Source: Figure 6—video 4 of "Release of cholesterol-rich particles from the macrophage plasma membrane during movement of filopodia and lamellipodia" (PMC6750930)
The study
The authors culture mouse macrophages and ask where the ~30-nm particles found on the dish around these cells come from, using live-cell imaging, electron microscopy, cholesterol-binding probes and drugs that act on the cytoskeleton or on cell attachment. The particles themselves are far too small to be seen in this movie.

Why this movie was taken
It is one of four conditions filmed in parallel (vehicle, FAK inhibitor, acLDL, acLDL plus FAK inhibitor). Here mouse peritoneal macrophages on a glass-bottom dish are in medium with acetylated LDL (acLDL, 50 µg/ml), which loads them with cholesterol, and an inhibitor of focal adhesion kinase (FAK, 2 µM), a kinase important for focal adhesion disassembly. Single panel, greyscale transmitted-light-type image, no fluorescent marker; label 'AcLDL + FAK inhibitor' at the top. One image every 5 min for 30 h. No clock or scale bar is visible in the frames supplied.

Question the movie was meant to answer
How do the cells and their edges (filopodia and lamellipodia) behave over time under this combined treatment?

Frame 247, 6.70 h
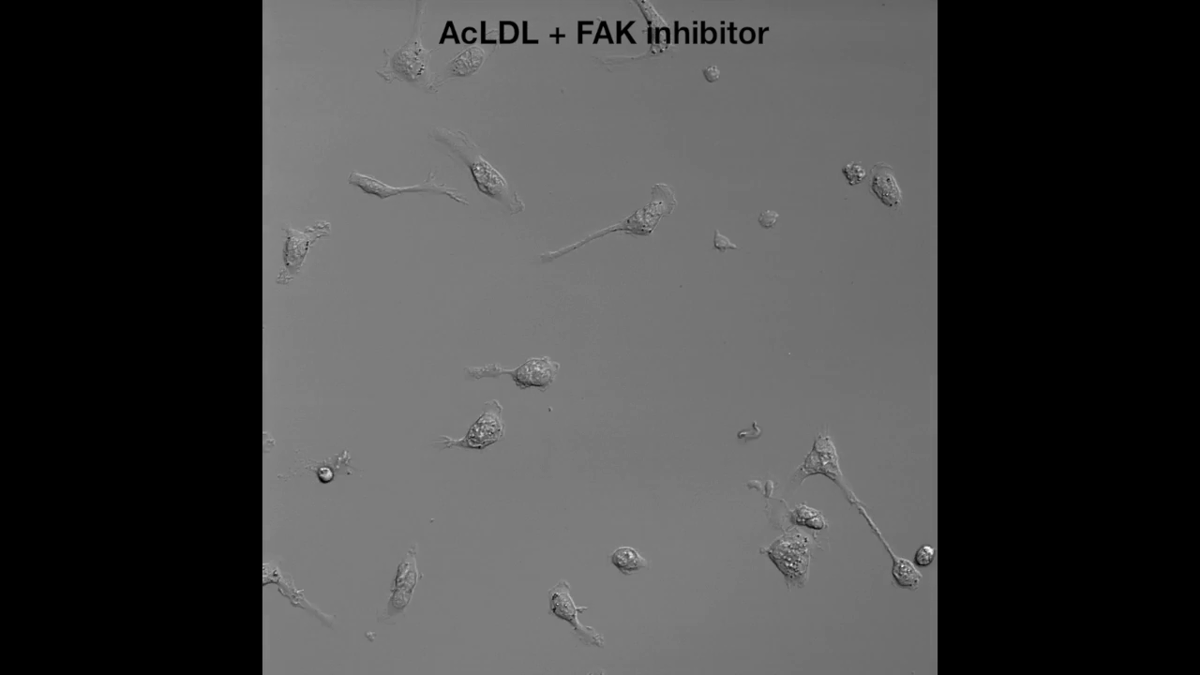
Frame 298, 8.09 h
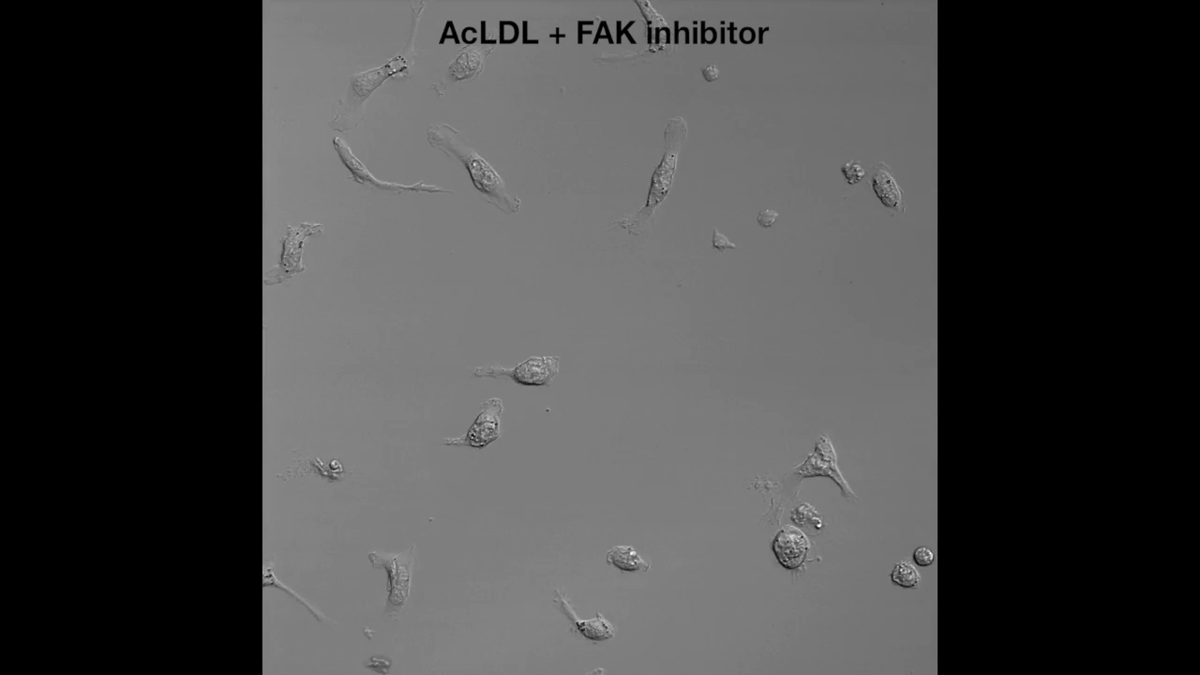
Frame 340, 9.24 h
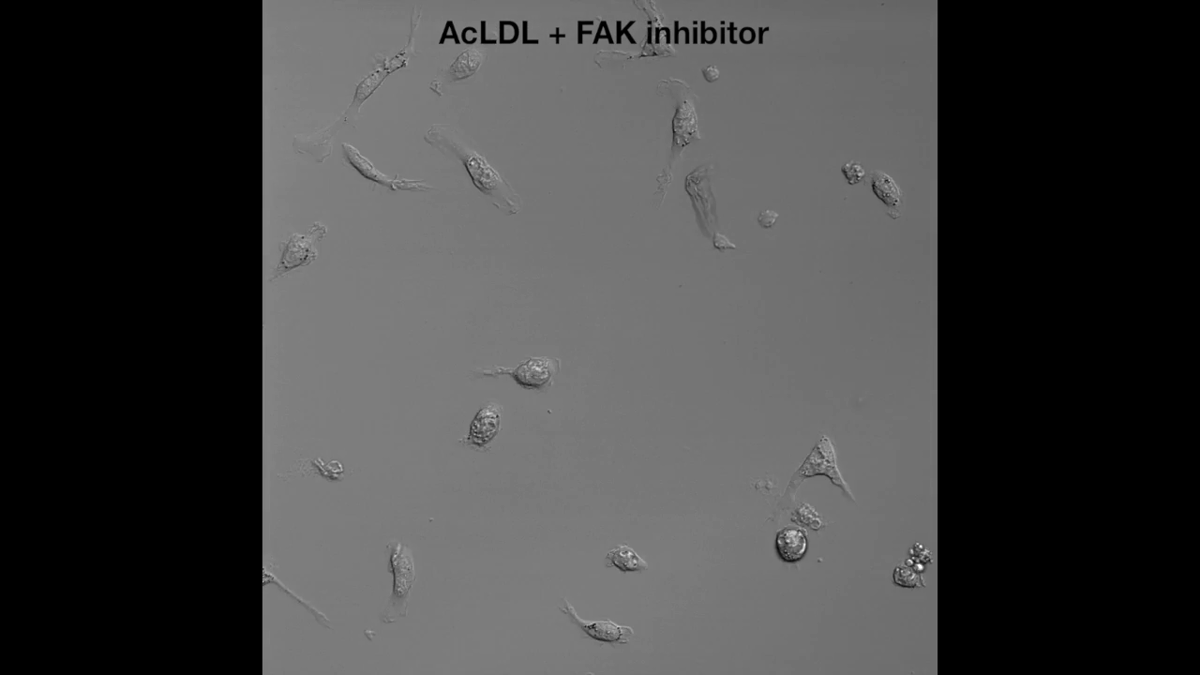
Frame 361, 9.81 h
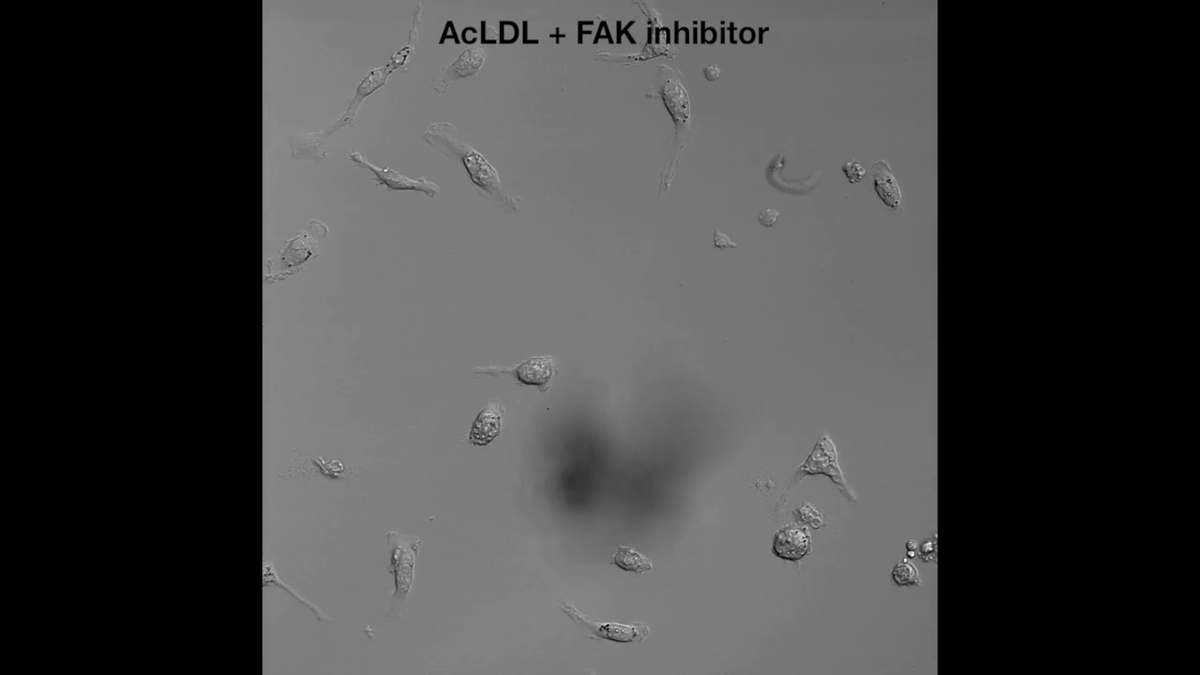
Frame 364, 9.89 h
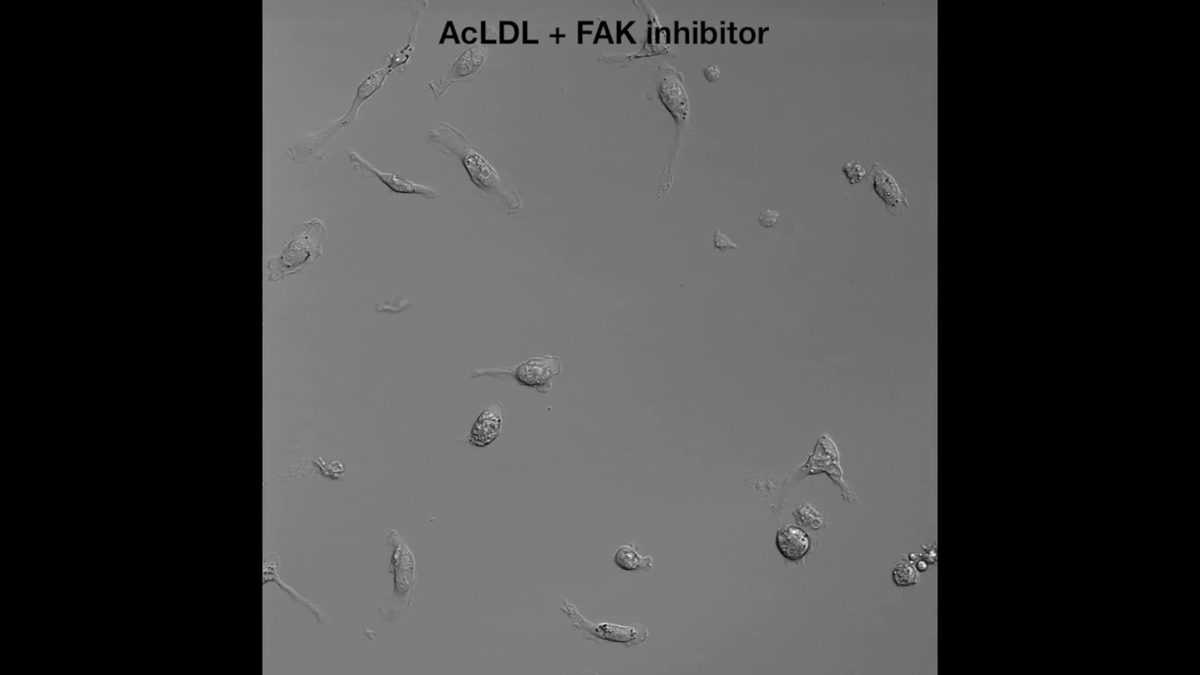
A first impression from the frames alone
A contracting macrophage leaves two stalked, vesicle-like lobes that stay fixed on the dish for about 23 h. Seen: as the flat cell collapses (6.70 and 6.84 h), its old margin is left as thin looped strands with two rounded lobes at the far end. The strands fade by about 7.7 h. Small spots remain at the lobes' site, resolve into a pair, and can be followed at 8.09, 12.67, 18.86, 24.85 and 30.00 h at essentially the same place. Known: migrasomes are vesicles that grow on retraction fibres, and their membrane is rich in tetraspanins and cholesterol. Inference: retraction or dying contraction may deposit strongly adherent, micrometre-scale membrane bodies, a visible size class beyond the 30-nm particles. The parent later looks dead, so apoptotic blebs are the main alternative.

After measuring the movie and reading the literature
Dying macrophage leaves lasting membrane beads behind
When a macrophage shrank and died, the arm it left stuck to the dish rounded into two balls that collapsed about an hour later, and their remains stayed in place for the remaining 22 hours; four of the eight dying cells viewed left such beads or dots, while three sites where living cells pulled back did not.

A flat macrophage at lower right shrinks within about 20 min from 6.2 h. The arm it had spread on the dish stays, condenses into two lobes joined to the body by a thin strand, and the body becomes blebby. By 7 h the lobes are bright balls. The first reader saw this correctly but missed the next step. At 7.46-7.51 h both balls collapse to about half their contrast while fixed debris nearby does not change. What lasts to 30 h is two low remnants in a field of dots. They were absent before contraction and move only as debris elsewhere does. Part of the 'looped strands' is a live neighbour's arm.

Is this shed by living cells as they retract, or a trace of death? No death or membrane marker was used, a blind count failed, and the cells were chosen by eye, so the answer rests on a small comparison. Of eight dying cells viewed, four left beads or dots: three of four in this movie, one of one with acLDL alone, none of two in DMSO and none of one with FAK inhibitor alone. Cells still spread when they died did so in four of five cases; rounded cells in none of three. The exception is a DMSO cell. Three sites where living cells withdrew returned to background. FAK inhibition is not needed; whether acLDL is needed cannot be told, because it also keeps the cells spread.

The migrasome reading is therefore weak, though three sites cannot exclude rare ones. Membrane that stays where the cell lay and then rounds up fits the 'footprint of death', described in 2025 in epithelial, endothelial and fibroblast cells. Beaded protrusions of dying monocytes and macrophages are the closest rival, and the acLDL bead string looks like them.

One attractive idea did not hold up. In the index cell the balls collapse as the parent fades, which suggests shared rupture. In the two other footprints measured the beads show no such step, even where the parent later fades. It is one of three, and may be chance.

Seen: membrane left by shrinking, blebbing cells, its rounding in the index and acLDL cells, and its persistence. Untested: apoptosis, rupture, cargo, and any role of cholesterol. The source paper neither reports nor plots this in the text and figures examined, and says it saw no migrasome-like structures. What may be new is modest: spread primary macrophages as makers of footprints that stay uncleared for up to 23 h.

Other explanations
Beaded apoptopodia or ordinary apoptotic bodies: about 15%. For: beads on a string are known in dying monocytes and THP-1 macrophages, and the acLDL bead string resembles them. Against: in the index and acLDL cells the beads form where the arm or tail already lay; apoptopodia extend outward. Test needed: finer time steps with annexin V.

Migrasomes on retraction fibres of a living cell: about 5%. For: stalked, rounded, micrometre-sized. Against: formed as the parent shrank into death; 0 of 3 live-retraction sites kept any residue. Only three sites, so rare migrasomes are not excluded. Test needed: tetraspanin-4.

Fragment pulled off by the live neighbour: under 5%. Its arm crosses the tether, but the lobes existed by 6.48 h, before it reached them.

Settled debris, drift or compression: under 3%. Absent before contraction, moves with fixed debris, far above background.

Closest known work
PMC12528690 (opened), nearest: 'Footprint of death'. Same: retracting apoptotic cells leave membrane anchored to the substrate, flat at first, then rounding into vesicles about 2 µm wide, distinct from migrasomes and apoptopodia. Differs: A431, HUVEC, MEF and HeLa with induced apoptosis; macrophages appear as eaters of footprints. In the passages read I found no 22-h follow-up. Left as new: primary macrophages as the source, and long persistence.

PMC4490561 (opened in part): beads-on-a-string apoptopodia of dying THP-1 monocytes. Same: beads on thin strings. Differs: protrusions extend outward.

PMC12817897 (opened in part): THP-1 macrophages dying of influenza virus form beaded apoptopodia and ghosts. Same: beads from dying macrophages. Differs: infection; protrusions.

PMC6750930 (source, opened): 30-nm lawns only.

PMC11473597 (migrasome review, abstract only): stalked vesicles behind living migrating cells.

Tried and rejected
Focus or gain change as the cause of the collapse: rejected with debris and the neighbouring round cell. Drift: the spots mostly move with fixed debris. Need for FAK inhibition: rejected, since acLDL alone gives beads (1 of 1). Need for acLDL: cannot be told; without acLDL 0 of 3 deaths left a footprint, but only one of those cells was spread. Collapse in step with the parent as a general step: not supported, 0 of 2 other footprints. Automatic census of new static spots: failed its positive control, because it misdated the index pair (25.9 h instead of about 6.5 h), so neither its hits nor its gaps are used. Residue RMS for the left (1.4-1.9) and lower-middle (3.5-4.8) footprints: the boxes include cell material at some times, and the lower-middle value was 4.1 before death, so both cases rest on the image series. Not classed: the right-edge pair that breaks up at about 9 h, and a DMSO cell that rounds at 29.5 h and leaves no beads but whose fate is not seen. Literature on macrophage remnants and foam-cell vesicles: nothing closer.

